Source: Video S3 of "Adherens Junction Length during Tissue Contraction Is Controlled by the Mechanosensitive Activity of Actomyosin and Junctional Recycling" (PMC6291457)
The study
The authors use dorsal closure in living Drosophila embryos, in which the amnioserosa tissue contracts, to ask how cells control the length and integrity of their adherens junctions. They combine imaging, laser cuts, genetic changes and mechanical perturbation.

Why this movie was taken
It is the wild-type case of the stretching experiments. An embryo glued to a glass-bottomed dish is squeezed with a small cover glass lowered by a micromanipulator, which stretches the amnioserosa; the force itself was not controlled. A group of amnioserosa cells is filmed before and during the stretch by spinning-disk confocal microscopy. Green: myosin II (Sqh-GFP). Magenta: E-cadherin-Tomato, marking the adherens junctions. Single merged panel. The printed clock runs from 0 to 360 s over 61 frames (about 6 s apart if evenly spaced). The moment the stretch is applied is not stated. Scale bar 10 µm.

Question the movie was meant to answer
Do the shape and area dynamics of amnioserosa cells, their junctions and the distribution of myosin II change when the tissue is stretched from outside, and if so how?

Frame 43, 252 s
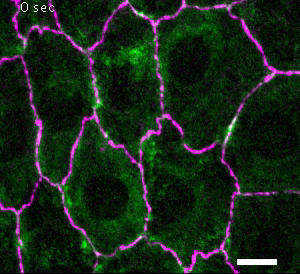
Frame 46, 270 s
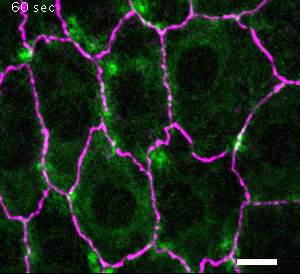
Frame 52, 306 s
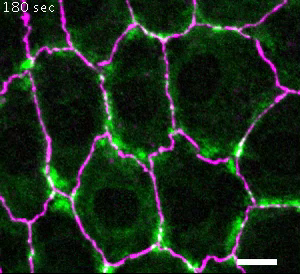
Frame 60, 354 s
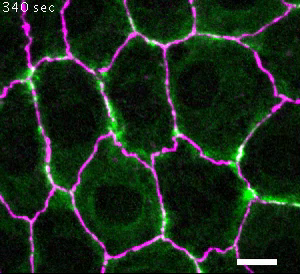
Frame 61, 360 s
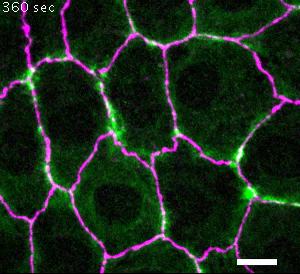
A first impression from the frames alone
A deeply bowed border flattens while myosin accumulates mainly on its concave side. Seen: at clock 0-60 s this border bows smoothly down into the central cell. From about 120 to 240 s Sqh-GFP gathers just above it, apparently in the upper right cell, and the border becomes shallow by 340 s although its ends stay about 16 µm apart (earlier measurement). Inference: pulling from outside should separate the ends, so one-sided junctional contractility or membrane and cadherin removal is likelier. This is a candidate case of one cell shortening a shared junction from its own side. A change in pressure difference between the two cells could also flatten it.

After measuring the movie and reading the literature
One bowed cell border straightens beside one-sided myosin
After a fly embryo is squeezed, one bowed cell border (1 of 22 measured) loses about 15% of its length and flattens over six minutes while the motor protein myosin gathers mostly on its inner-curve side, but no test showed that the one-sided myosin causes the flattening.

What cannot be settled comes first. Whether the myosin belongs to one cell, and whether it pulls this border flat, needs mosaic labelling, ablation and z-stacks. The tests possible here were null or against a general rule.

The event itself is real, in 1 border of 22 in 1 embryo. When the squeezed embryo comes back into view, the border between the upper-right and central cells is over-long and sags into the central cell. Over six minutes its path falls from about 20 to 17 um, its ends stay about 16 um apart, and straightness rises from about 0.81 to 0.93, in two tracings. The ends are not pulled apart.

In the middle of the arc, myosin rises from about 5 to 71 units on the upper-right cell's side by 200 s, against under 3 on the other. It starts 3.5 um inside that cell, too far for blur. Along the whole border the ratio is nearer two to one, because the central cell has its own patch at the corner.

Myosin and flattening start together and myosin does not lead. Across the field, the side with more myosin did not predict which way borders moved (rho 0.27 without this border), and another bowed border flattened with myosin on its convex side. Stronger bias did go with more shortening (rho -0.67), uncorrected and from one embryo. One-sided myosin is common: 10 of 22 borders. Both neighbours lose area, which does not support the central cell inflating.

The simplest reading is the paper's average response, in a border that began bowed. It was a third longer than its earlier mean, then shortened toward it, and was straight at release. The paper plots myosin rising as perimeter falls and prints this border in Figure 2D without comment. It does not, in what I read, analyse side or curvature. But the reading is not proven as a rule: over 21 borders, elongation predicted neither shortening (rho -0.20) nor myosin gain (rho -0.17), whereas the paper's own relation is between whole cells (Fig S4B). I lowered its probability to 0.55.

PMC4656187, opened in part, already describes amnioserosa membranes moved by unequal myosin in neighbours. What is left is one example on a stretched, bowed border.

A loose end: this slackest border gathered much myosin, although the paper calls high straightness essential. The next two slackest gained little, and such low straightness is rare but present in Figure S2B. That is one case, not a contradiction.

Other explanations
(1) Upper-right cell shortens or pulls the border from its own side: about 0.25 as a substantial contributor. For: one-sided patch, flattening toward it, same period; |side bias| v path loss rho -0.67, p 0.0006, 22 borders, one embryo, uncorrected; before stretch this border moved toward the side with more myosin (rho 0.41, p 0.024, autocorrelated frames), though the bow itself did not track bias (rho -0.15, p 0.42). Against: no lead of myosin; change of bow v side bias rho 0.36 p 0.10, 0.27 p 0.24 without this border; framewise rho 0.09 p 0.13, 0.01 p 0.88 without it; border (7,51) flattened with myosin on its convex side and (5,9), also bowed, has convex-side myosin.
(2) Pressure change: about 0.15. For: the bow implies higher pressure above, which may fall. Against: central cell shrinks 613 -> 512 um2 while the upper falls 723 -> 646; area is not pressure.
(3) Passive recoil, or membrane/cadherin removal: about 0.3 as contributor. For: flattening starts with myosin under a fifth of its peak, and its rate does not follow myosin. Against: summed cadherin nearly flat, but clipped.
(4) Tilt or focus: about 0.1 as main cause. For: dim gaps at both arc ends; Methods do not say single plane or projection. Against: smooth change, straight in the later movie.
(5) Ends pulled apart by the stretch: not supported, chord does not grow.
(6) Origin of the bow as leftover of the central cell's pulse in frames 31-32: plausible, hidden by the title card.
Contributors can overlap, so these do not sum to 1.

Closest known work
PMC6291457 (source, opened): same border printed; same myosin rise and shortening on average. Left as new: one example where the myosin is mostly on one side of a deeply bowed border.
PMC4656187 (opened, passages only): amnioserosa membranes move by the balance of medial myosin in neighbouring cells. Same idea of imbalance; differs in being unstretched pulses and cell strain.
PMC4915814 (abstract only): unipolar junctional myosin II in germ-band extension. PMC5022056 (abstract only): myosin light chain on one side of interfaces in the fly eye. Both make one-sided junctional myosin a known kind in other tissues.

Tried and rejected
Myosin leads flattening: not supported. Side of myosin predicts direction or flattening: not supported over 22 borders. Straightness predicts gain: no (39). Own elongation predicts shortening or gain: no, n 21 (44; a first version returned nothing, 31). Central cell expands: no, it shrinks (22). Following the border through mmc5: segmentation leaked after the first frames, only the start is used (25). First segmentation merged the upper cell with its neighbour, fixed with seeds (21, 22).

